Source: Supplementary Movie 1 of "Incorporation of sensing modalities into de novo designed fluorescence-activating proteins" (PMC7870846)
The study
The authors engineer small computer-designed β-barrel proteins (mFAPs) that bind an added small molecule, DFHBI or a derivative, which is non-fluorescent when free in solution and can fluoresce when held by the protein. They test variants as labels and sensors in vitro, in bacteria and in mammalian cells.

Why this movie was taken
It is part of testing the variants as labels in mammalian cells. A live COS-7 cell expresses the variant mFAP2a, targeted to the endoplasmic reticulum (ER) by a C-terminal sec61β localization sequence, and is labelled with 40.0 µM DFHBI in PBS. Single greyscale panel; grey level is fluorescence from the mFAP2a–DFHBI label. Widefield epifluorescence, 60x/1.2 NA water-immersion objective, so out-of-focus light is included. 200 ms exposures every 5 s, 25 frames, about 2 min in total; playback 5 frames per second. No clock or scale bar in the frames; pixel size not given. No treatment is described during filming.

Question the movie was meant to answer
In a live cell, what does the ER-targeted mFAP2a label with DFHBI show, and how do its pattern and signal behave over about two minutes of repeated imaging?

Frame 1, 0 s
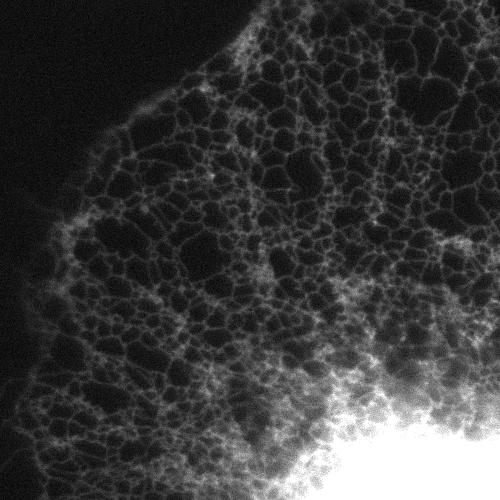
This COS-7 cell carries mFAP2a on the membrane of its endoplasmic reticulum, a continuous system of sheets and tubules. Sec61β is a tail-anchored protein, so its single C-terminal membrane segment should hold the barrel on the cytosolic face, where DFHBI that has crossed the plasma membrane can bind and light up. From other work, reticulon-family proteins curve the tubules, atlastins fuse them into three-way junctions, and microtubules and their motors pull, slide and extend them, so the network normally rearranges within seconds. The movie asks whether the label follows this traffic faithfully and whether its signal survives repeated excitation, where bleaching and exchange of bound DFHBI for fresh dye would compete.

At the start the ER looks intact and well spread: in the thin periphery, fine tubules meet at junctions and enclose polygons of unlabelled cytoplasm, with denser patches along the cell margin that are probably crowded tubules or small sheets. Toward the cell centre the ER thickens into a mass that saturates the display; stacked membrane and out-of-focus light both contribute, so its structure cannot be read. Rounded dark gaps beside it are probably other organelles that exclude ER. The space outside the cell is dark, as expected if unbound DFHBI barely fluoresces.

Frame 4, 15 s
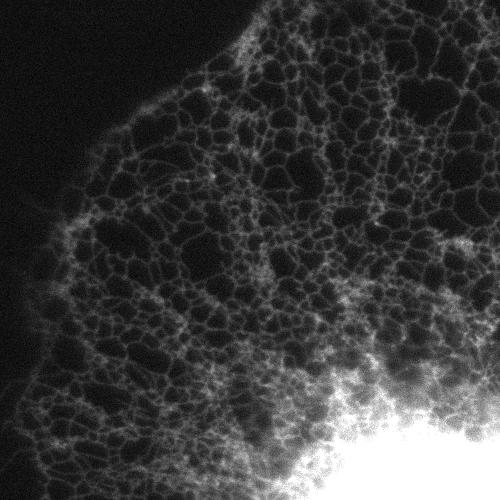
The ER is remodelling locally while keeping its overall layout, a balance typical of a live network whose tubules are under tension and tied to a slower-changing scaffold, probably microtubules. Many large polygons and the dense patches along the cell margin can still be recognised after 15 s, but the tubules between them have shifted and the small meshes have changed shape. In one of the largest peripheral polygons, a short, free-ended tubule draws the wall into a cusp through 10 s; by 15 s only a nub is left and the wall has flattened. This looks like retraction after a pull or attachment on the tip was released, with membrane tension straightening the wall. From other work, free tubule ends are thought to be unstable and often retract (PMC5021524). Nearer the centre the meshwork changes more from frame to frame, and some rounded gaps become more clearly outlined; organelles shifting among the membranes could do this, as could tubules moving through focus.

mFAP2a signal stays on the tubules with no clear peripheral loss, so bleaching is small so far. The saturated centre cannot test this.

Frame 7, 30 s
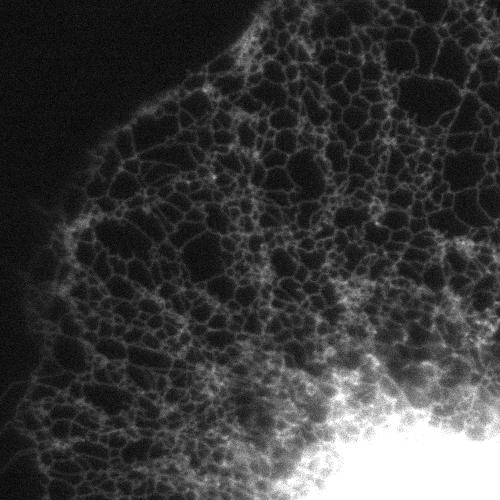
The ER keeps exchanging individual tubules while its larger framework holds, and the quickest changes are still in the crowded membrane near the cell centre. There, a dark gap bordering the dense ER becomes sharper and reaches further inward, mostly from 25 s on, and by 30 s a long, straight strand runs along one side of it. This could be an ER tubule or sheet edge pulled taut, perhaps along a microtubule, beside an organelle that moved in. Membrane shifting through focus would look similar.

In the thin periphery, a short tubule projects into another large polygon from 15 to 25 s. At 30 s it is fainter, but a dim strand still follows its line, so it has probably tilted out of focus rather than retracted. The wall that lost its projecting tubule by 15 s is smooth from 20 s on, as expected if no pull remains there.

mFAP2a still marks fine tubules clearly, with no obvious peripheral dimming, so the label is following the rearrangement with little bleaching so far.

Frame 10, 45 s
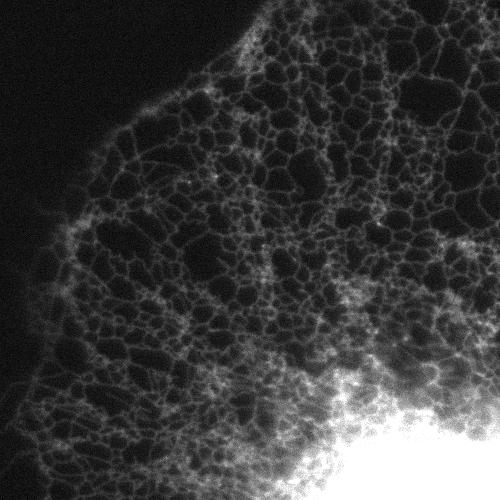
The ER is turning over fine connections within a scaffold that has held throughout: the large peripheral polygons and margin patches persist, while single tubules come and go. In one large polygon, the tubule that dimmed at 30 s stands out again at 40 s as a curved strand, and by 45 s it points into the open space with a free end. It springs from the same junction as before, so it is probably one tubule that has lengthened or swung free of the neighbouring mesh rather than a new one. Growth would probably need motor pulling or attachment to a microtubule tip, neither of which is labelled. Elsewhere in the periphery, a thin straight strand joins two facing walls at 35 s, where none was seen at 30 s, and by 45 s it continues past one of them. A tubule that reached and joined the opposite wall would look like this, although the fusion itself is not resolved.

Near the centre, the straight strand seen at 30 s fades by 35-40 s, so it was a transient arrangement or passed out of focus, not a lasting track. A curved strand beside a rounded gap sharpens instead, perhaps ER wrapping an unlabelled organelle.

mFAP2a still resolves single peripheral tubules without obvious dimming.

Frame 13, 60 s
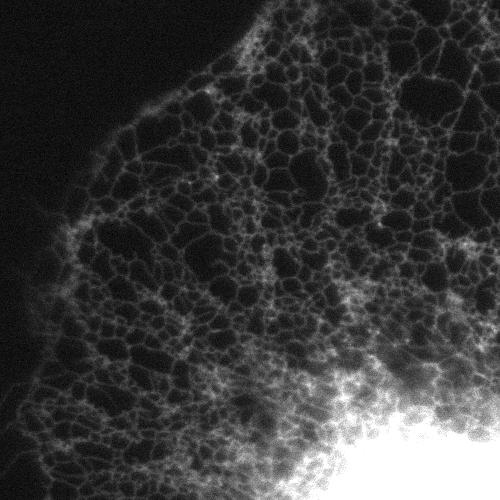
The ER is still reshaping its finer strands under tension while the peripheral framework holds. The free-ended tubule seen at 45 s bends over this interval, and by 60 s it is a short hook arching back toward the polygon wall. Either it is swinging over to rejoin the wall, or it is being drawn back in; no fusion is resolved. What looks like a blunt stub in a neighbouring large polygon barely moves and encloses a tiny dark centre, so it is probably a small stable loop rather than a stalled free end. In a mesh just below the hook, a thin strand appears at 50-55 s and divides it by 60 s.

Beside the dense ER, the rounded strand sharpens into an angular corner with strands leading away from it, one of them a thin diagonal along the edge of the dark gap. That fits a junction pulled by connected membranes, and it weakens my earlier suggestion of ER wrapping an organelle. Farther along the dense region, two clear gaps blur into a dark haze, probably as membrane or an organelle shifts in depth.

mFAP2a still outlines peripheral tubules without obvious dimming. The saturated area in view is smaller mainly because the field is drifting and carries part of the dense centre out of frame, so it is not evidence of bleaching.

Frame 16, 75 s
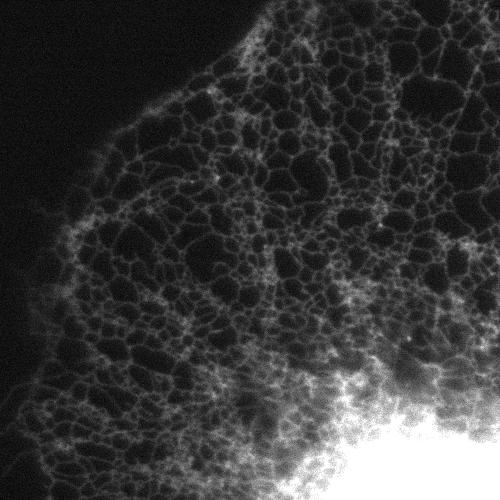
The ER is subdividing some meshes, so its connectivity keeps changing within a framework that persists. The bent tubule from 60 s curls round until by 75 s it forms a small, nearly closed loop against the polygon wall. That favours rejoining over retraction, although the contact is too fine to tell fusion from overlap. A thin strand now divides a large polygon near the cell margin, first complete at 70 s and cutting off about a quarter to a third of its area. Farther along the periphery, another strand crosses a large mesh and splits it in two from 65 s. These could be new tubules that reached the opposite wall, existing walls that slid inward along their junctions, or strands moving into focus. The strand that bridged two walls at 35 s shortens as its meeting point slides along one of them at 70-75 s, which shows junctions moving without the link being lost. The small loop in the neighbouring polygon stays put.

Toward the dense ER, a hazy mesh clears into a dark, sharply outlined gap between 65 and 70 s, probably as a strand slid to its edge or left focus. The angular corner holds throughout, as expected of a junction under balanced pull.

mFAP2a still resolves peripheral tubules, with no marked loss of signal.

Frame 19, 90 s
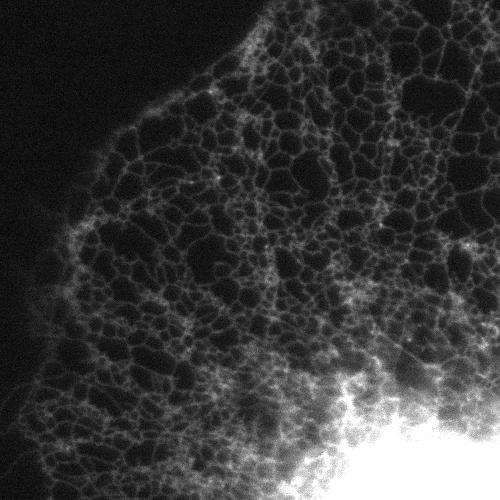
The ER now holds a long, straight strand beside its dense central mass, which suggests that membrane there is drawn taut between two attachments. The strand sharpens and brightens from 75 to 90 s along the line of the thin diagonal that already led to the angular corner, so it is an existing tubule or sheet edge being tightened, joined by more membrane or coming into focus, rather than a new one pulled out. Its link to the corner fits the earlier idea of a junction under balanced pull. A second, fainter strand becomes visible down the side of the dark gap, meeting the first at its outer tip.

In the periphery, the bent tubule now completes a small ring against its polygon wall, strengthening the case that it rejoined. The strand across the polygon near the margin does not last: at 80 s only a segment of it is clear, and by 85 s the polygon is open again, so that link broke, slid away or left focus within about 10 s. By contrast, the strand that split the larger mesh farther along the periphery holds through 90 s.

mFAP2a keeps peripheral tubules readable. The saturated centre takes up less of the view mainly because the field drifts, and brightness followed on the same structures is nearly steady.

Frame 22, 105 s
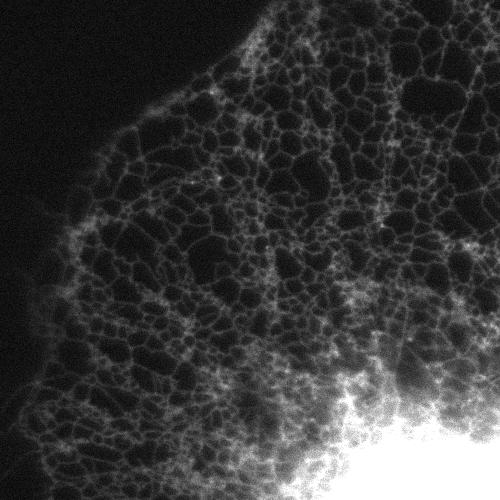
The ER beside the dense central mass shifts its straightest strand from one side of the dark gap to the other, so tension there is probably being redirected within seconds. The outer part of the diagonal strand is lost by 95 s, but its inner part still reaches the angular corner. Meanwhile the fainter strand down the side of the gap strengthens to a clear line by 100 s, and by 105 s it can be followed farther outward into the meshwork, so the two meet at a point and bound the gap like a wedge. Progressive lengthening fits a tubule drawn along a microtubule, though a strand tilting into focus would look similar. It lies on the same side of the gap as the strand at 30 s but at a clearly different angle, so the two do not show one shared track.

In the periphery, a thin straight strand divides a large open polygon from corner to corner between 90 and 95 s and holds, either as a new connection or a wall that slid in. A strand also crosses the polygon near the margin again at 105 s, close to where the earlier one vanished, which suggests a favoured path or one tubule moving in and out of focus. The small ring keeps its closed outline and becomes more square, so the rejoined tubule has lasted, and the small stable loop stays.

mFAP2a shows no clear dimming.

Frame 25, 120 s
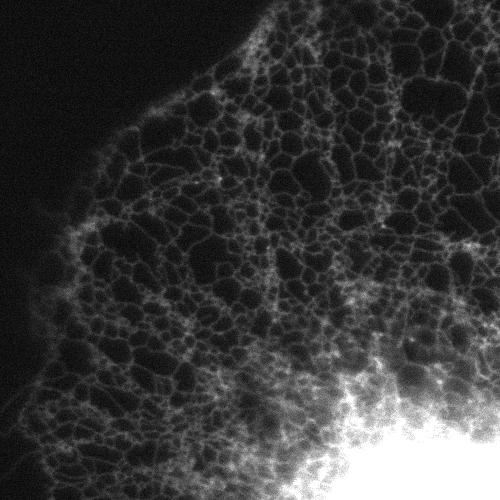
The ER is again redirecting tension beside its dense central mass. The straight strand along the dark gap persists at 110 s, loses its continuous line by 115 s, and at 120 s remains as separate segments. The strand on the gap's other side bows and moves inward from 110 s, and by 120 s it crosses the gap, separating a sharply outlined pocket from a rounder one. A junction sliding down the first strand as its pull was released could do this, as could strands changing depth.

In the periphery, the strand across the polygon near the margin is gone by 115 s, so two meshes again look like one larger opening. A short, free-ended tubule projects from the wall of another large polygon at 110 s, is a nub at 115 s and has gone by 120 s. It leaves nearly the same spot, beside the same bright junction, as the one that retracted by 15 s, so something there may pull on the membrane repeatedly. The small ring and the strand that split the open polygon at 95 s both hold to the end.

Over two minutes, mFAP2a has kept single peripheral tubules readable while the framework held, and the brightness of peripheral ER followed through the drift stays within about 3% of its start. Bleaching and dye exchange cannot be separated from this, and the saturated centre remains untested.

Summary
The ER of this COS-7 cell behaves as a continuous membrane network that changes its connections while keeping its overall plan. From other work, reticulons curve the tubules, atlastins fuse them into junctions (PMC5021524), and microtubule motors pull them; none of these is labelled here. The large peripheral polygons and dense margin patches remain recognisable from 0 to 120 s, but finer tubules rearrange within seconds. A short free-ended tubule retracts between 10 and 20 s and its wall straightens, consistent with membrane tension; another projects from nearly the same spot at 110 s and is gone by 120 s. A second tubule points freely into its polygon at 45 s, bends by 60 s, nearly closes a loop by 75 s and forms a ring that lasts to 120 s, so rejoining is likelier than retraction, though fusion was never resolved. New strands divide polygons lastingly from about 65 and 95 s, while one near the margin is transient, seen at 70-80 s and again at 105-110 s. Beside the dense central ER, straight strands appear or sharpen at 25-30, 75-90 and 100-110 s, through pulling or movement in focus.

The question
The movie answers this largely for the periphery. It clearly shows mFAP2a with DFHBI marking a reticular ER in a live cell, with single peripheral tubules distinct from dark cytoplasm and background throughout. The label also follows remodelling, best seen in the free tubule at 45-90 s. Displayed peripheral brightness, followed on the same structures, stays within about 3% over 25 exposures. The saturated area in view shrinks by about a tenth, but slow drift of the field carries the dense centre out of frame and accounts for it, so no bleaching needs to be invoked. The centre is saturated, and no control separates low bleaching from replacement by fresh dye; in another fluorogen-binding tag, exchange greatly slows apparent bleaching (PMC5615068). Nor is there a test of whether the label alters ER behaviour. In COS-7 cells, overexpressed Sec61β with a small tag bundles ER onto microtubules, whereas RFP-tagged Sec61β does not (PMC6019657); no such thick swirls are seen in the periphery here.

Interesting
First, denser chains of small meshes run outward through the periphery and persist from 0 to 120 s, while neighbouring meshes change. They may follow stable microtubule bundles. I am sure they persist, but unsure of the cause. Co-imaging tubulin, then depolymerising microtubules with nocodazole, would test this.

Second, a few compact bright spots along these chains and near the margin last throughout, keeping their place relative to neighbouring junctions. They could be anchored junctions, small sheets or contacts with other organelles, or simply label aggregates. Confidence in their persistence is high, in their identity low. Confocal imaging with a second ER marker and markers for contact sites would help.

Third, some rearrangements recur in one place: a free-ended tubule leaves the same wall at 0-10 and 110 s, and a strand crosses the same margin polygon at 70-80 and 105-110 s. A persistent microtubule or a passing organelle could pull there repeatedly, but a tubule moving in and out of focus could mimic the crossing strand; confidence in the recurrence is high, in the cause low. The straight strands beside the central gap at 30 and 100 s differ in angle, so they do not show a shared track. Fast volumetric imaging with labelled microtubules would distinguish these, and disrupting kinesin or dynein would test for motor pulling.

